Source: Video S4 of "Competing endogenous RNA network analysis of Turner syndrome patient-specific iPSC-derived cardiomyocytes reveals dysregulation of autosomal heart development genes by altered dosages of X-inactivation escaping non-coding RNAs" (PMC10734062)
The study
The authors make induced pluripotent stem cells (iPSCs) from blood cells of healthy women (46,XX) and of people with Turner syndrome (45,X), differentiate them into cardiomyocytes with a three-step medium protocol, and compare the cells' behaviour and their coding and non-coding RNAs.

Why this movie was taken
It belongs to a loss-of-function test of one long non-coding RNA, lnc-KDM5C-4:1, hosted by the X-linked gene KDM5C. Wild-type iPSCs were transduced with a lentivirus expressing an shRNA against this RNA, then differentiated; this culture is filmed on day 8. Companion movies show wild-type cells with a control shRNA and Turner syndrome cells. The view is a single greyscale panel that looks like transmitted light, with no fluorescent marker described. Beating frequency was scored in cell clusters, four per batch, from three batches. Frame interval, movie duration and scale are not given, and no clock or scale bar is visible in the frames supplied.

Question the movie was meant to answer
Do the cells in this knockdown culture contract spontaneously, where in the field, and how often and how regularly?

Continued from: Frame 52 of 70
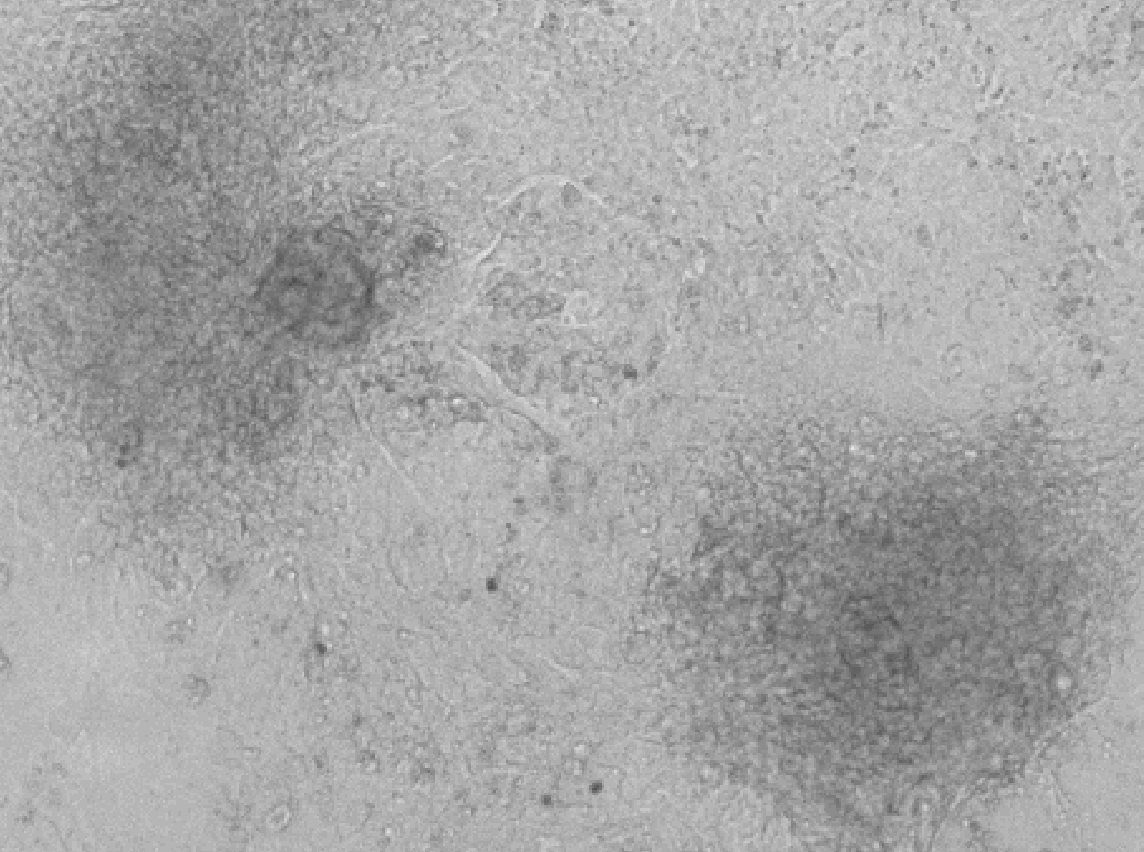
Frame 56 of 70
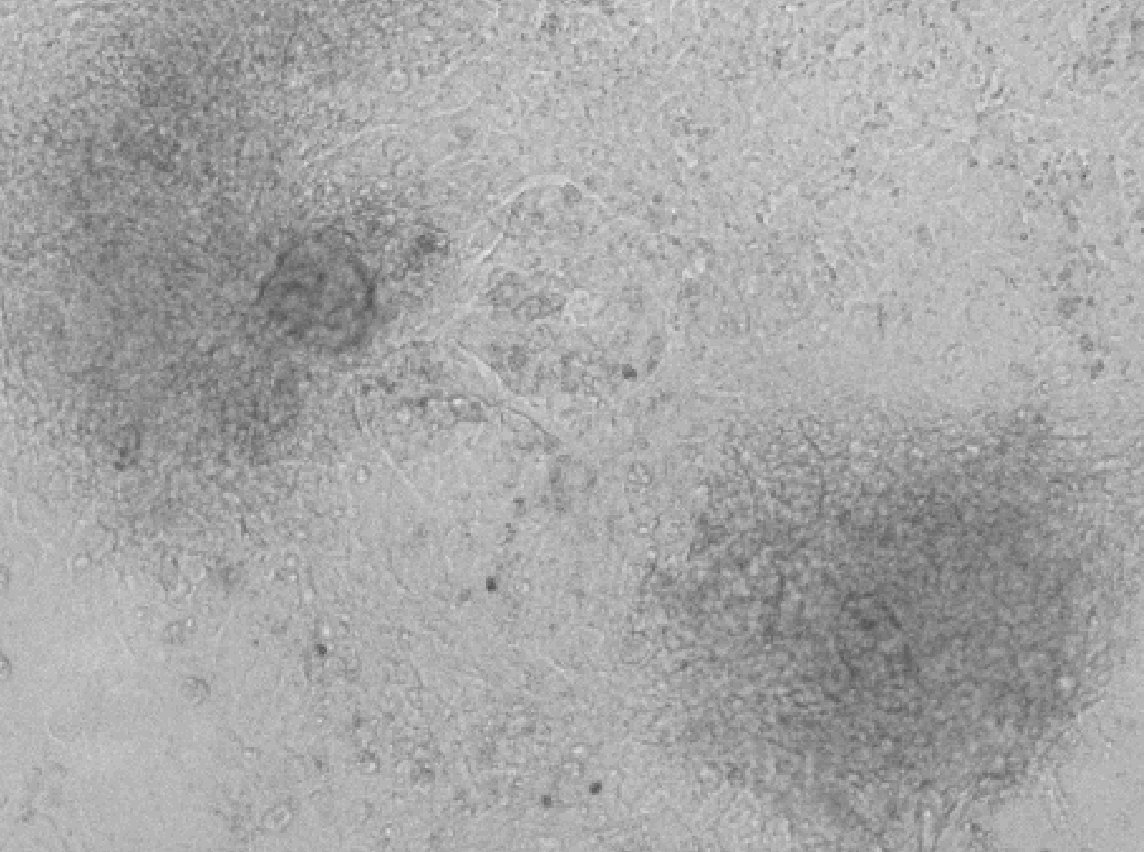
Both mounds hold their contraction through frame 55 and have relaxed most of the way by frame 56. The broad mound loosens from about 2.8% to 2% area loss, then regains the rest in one step while remaining displaced toward its border. The mound carrying the knot keeps about two fifths of its shortening at frame 56, and the knot is nearly home.

The beat lasted about six and a half frames from half-shortening to half-recovery, against about five in the earlier ones, so calcium may have been cleared more slowly or more regions may have relaxed out of step. In other work, monolayers with many multiphasic regions have longer contractions [PMC9299844], so a mechanical cause is possible as well.

The order of release is as before: muscle in the core lengthens first and the border recoils last. The amplitude is undiminished, so there is no sign of fatigue or of partial recovery of calcium release.

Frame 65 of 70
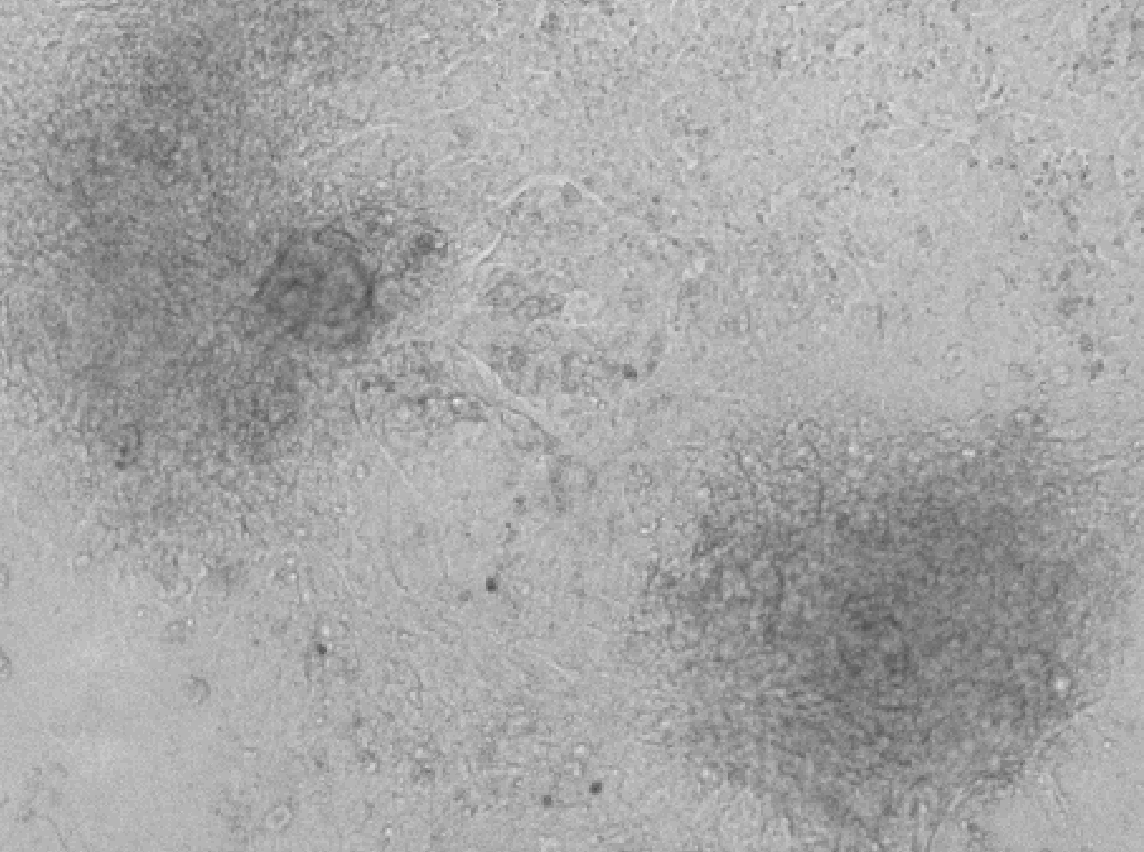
Both mounds recoil, take the longest rest so far, and then contract together. The step between frames 56 and 57 is the end of relaxation, with the flank cell sliding back to its resting place; from frame 58 to frame 63 the tissue is almost motionless. Shortening starts faintly at frame 64 and by frame 65 the broad mound has lost about 2.6% of its area and the mound carrying the knot about 1.1%, with the knot towed along.

The rest lasted about eight frames, against four to six before, so onset comes nearly 15 frames after the last. Pacemaking cells probably took longer to reach threshold, perhaps after the longer preceding contraction, or one impulse may have failed to arise or spread. The two mounds pause and restart together, so the delay lies in something they share, such as a common pacemaker or coupling between them, rather than in one cluster alone. One long interval cannot be blamed on lowering lnc-KDM5C-4:1.

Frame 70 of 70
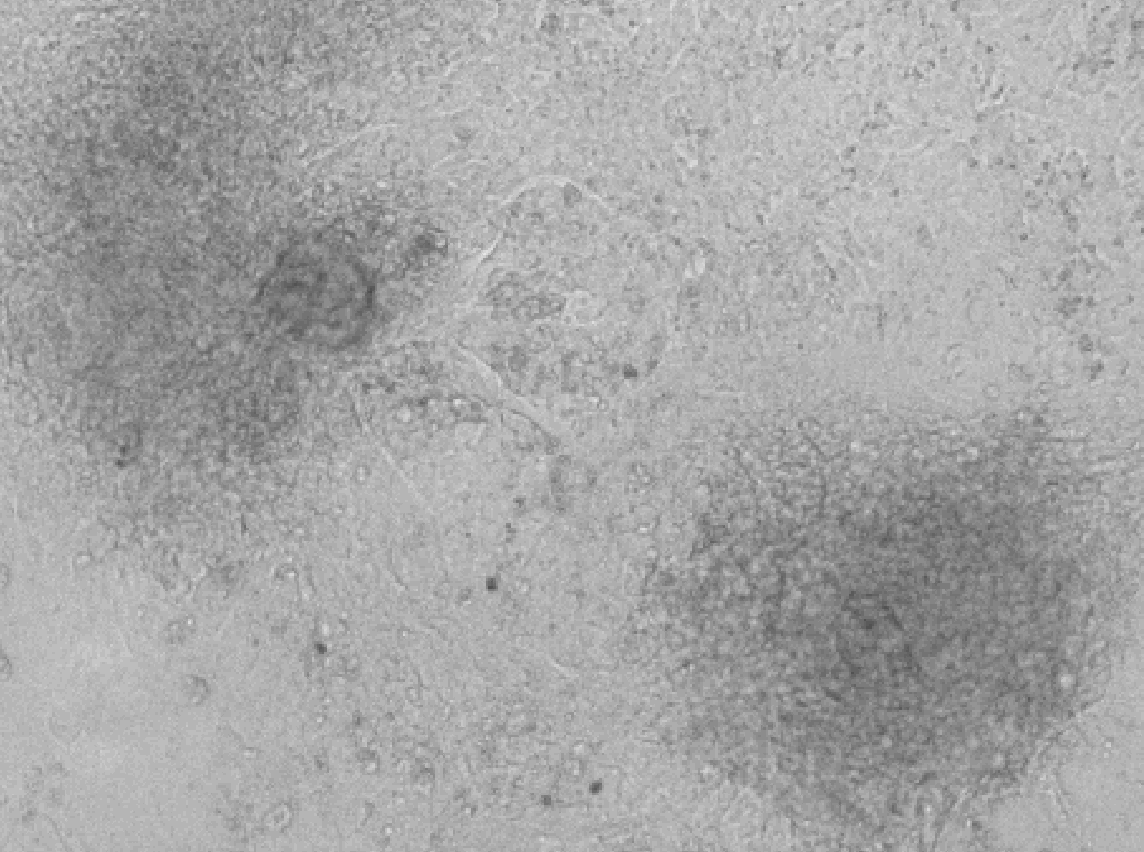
Both mounds hold a full contraction and start to relax as the film ends. From frame 66 to frame 69 the broad mound stays about 2.5–3% smaller in area and the mound carrying the knot about 1.5% smaller; at frame 70 the broad mound is back to half of its shortening, the second mound lags, and the knot is part of the way home. The flank cell slides farther along the margin, as it does late in each beat, and has not yet recoiled.

The film therefore shows seven contractions shared by both mounds, the first already under way and the last unfinished, with onsets about 11, 9, 11, 11 and 15 frames apart. Contraction is strong each time, and most of the unevenness lies in how long the tissue rests. Cardiomyocytes coupled within and probably between the mounds are the likely source. Without a frame time the rate is unknown, and this culture alone cannot show an effect of lowering lnc-KDM5C-4:1.

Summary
The knockdown culture beats spontaneously and repeatedly. Two dense mounds, one carrying a compact knot, contract together seven times: a beat already under way at frame 1, then onsets near frames 8, 20, 29, 39, 50 and 64, the last still relaxing at frame 70. In each beat the broad mound loses about 3% of its area and the knotted mound about 1.5%, with more than 5% local shortening in the core of each. Shortening takes one or two frames and is held for several; the tissue then relaxes unevenly and lies still. Borders converge from opposite sides, the sheet between the mounds is stretched by about 1%, and dark bodies in the open sheet shift far less, so drift or focus cannot explain it.

From other work, immature cardiomyocytes depolarise spontaneously, calcium release shortens sarcomeres, and gap junctions spread excitation; calcium clearance and elastic recoil restore length. That probably explains these cycles, though no marker shows the muscle, voltage or calcium here.

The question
Yes, the cells contract spontaneously. Both mounds do so on a shared schedule, and the knot is towed by about 3% of its width. Strands beside the mounds move later and may be muscle or pulled passively; the open sheet is nearly still.

Onset intervals are about 11, 9, 11, 11 and 15 frames (mean about 11, coefficient of variation about 19%), so the rhythm is continuous but moderately uneven. Contraction varies less (about 5–6.5 frames) than rest (about 4–8 frames). No beats per minute can be given without a frame time.

In the companion films, mean intervals are about 8 frames with the control shRNA, 9 in wild type and 11 in each of two Turner syndrome films. If all share one frame interval, the knockdown field beats at about two thirds of the control-shRNA rate and close to Turner cells. That is one field per condition with an unverified frame interval, so it is suggestive only.

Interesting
First, the two mounds start within half a frame of each other, with the broad mound perhaps leading. Electrical coupling through the sheet is the likeliest link; mechanical pull or a shared pacemaker elsewhere are alternatives. Confidence in the synchrony is high, in its cause moderate. Calcium or voltage imaging at high speed, connexin-43 staining and cutting the sheet between the mounds would separate these.

Second, contraction fills about 46% of the cycle here and about 51% in one Turner film, against about 24% with the control shRNA, 19% in wild type and 15% in the other Turner film. This fraction does not depend on frame rate, but it does not follow genotype either, so culture batch or attachment could cause it. In other iPSC-cardiomyocyte layers, rigid substrates give multiphasic contractions, and layers rich in them contract for longer [PMC9299844]. Confidence in the difference is moderate and in a knockdown effect low. Matched batches on soft and rigid substrates, with calcium recorded alongside motion, would test slow calcium clearance against mechanics.

Third, the last interval is long because both mounds rest longer, while beat strength is unchanged. A slower drift to threshold, or one failed impulse, could do this. Confidence is low with five intervals. Longer recordings of control and knockdown mounds, with pacemaker-current block, would show whether the knockdown alters pacing.

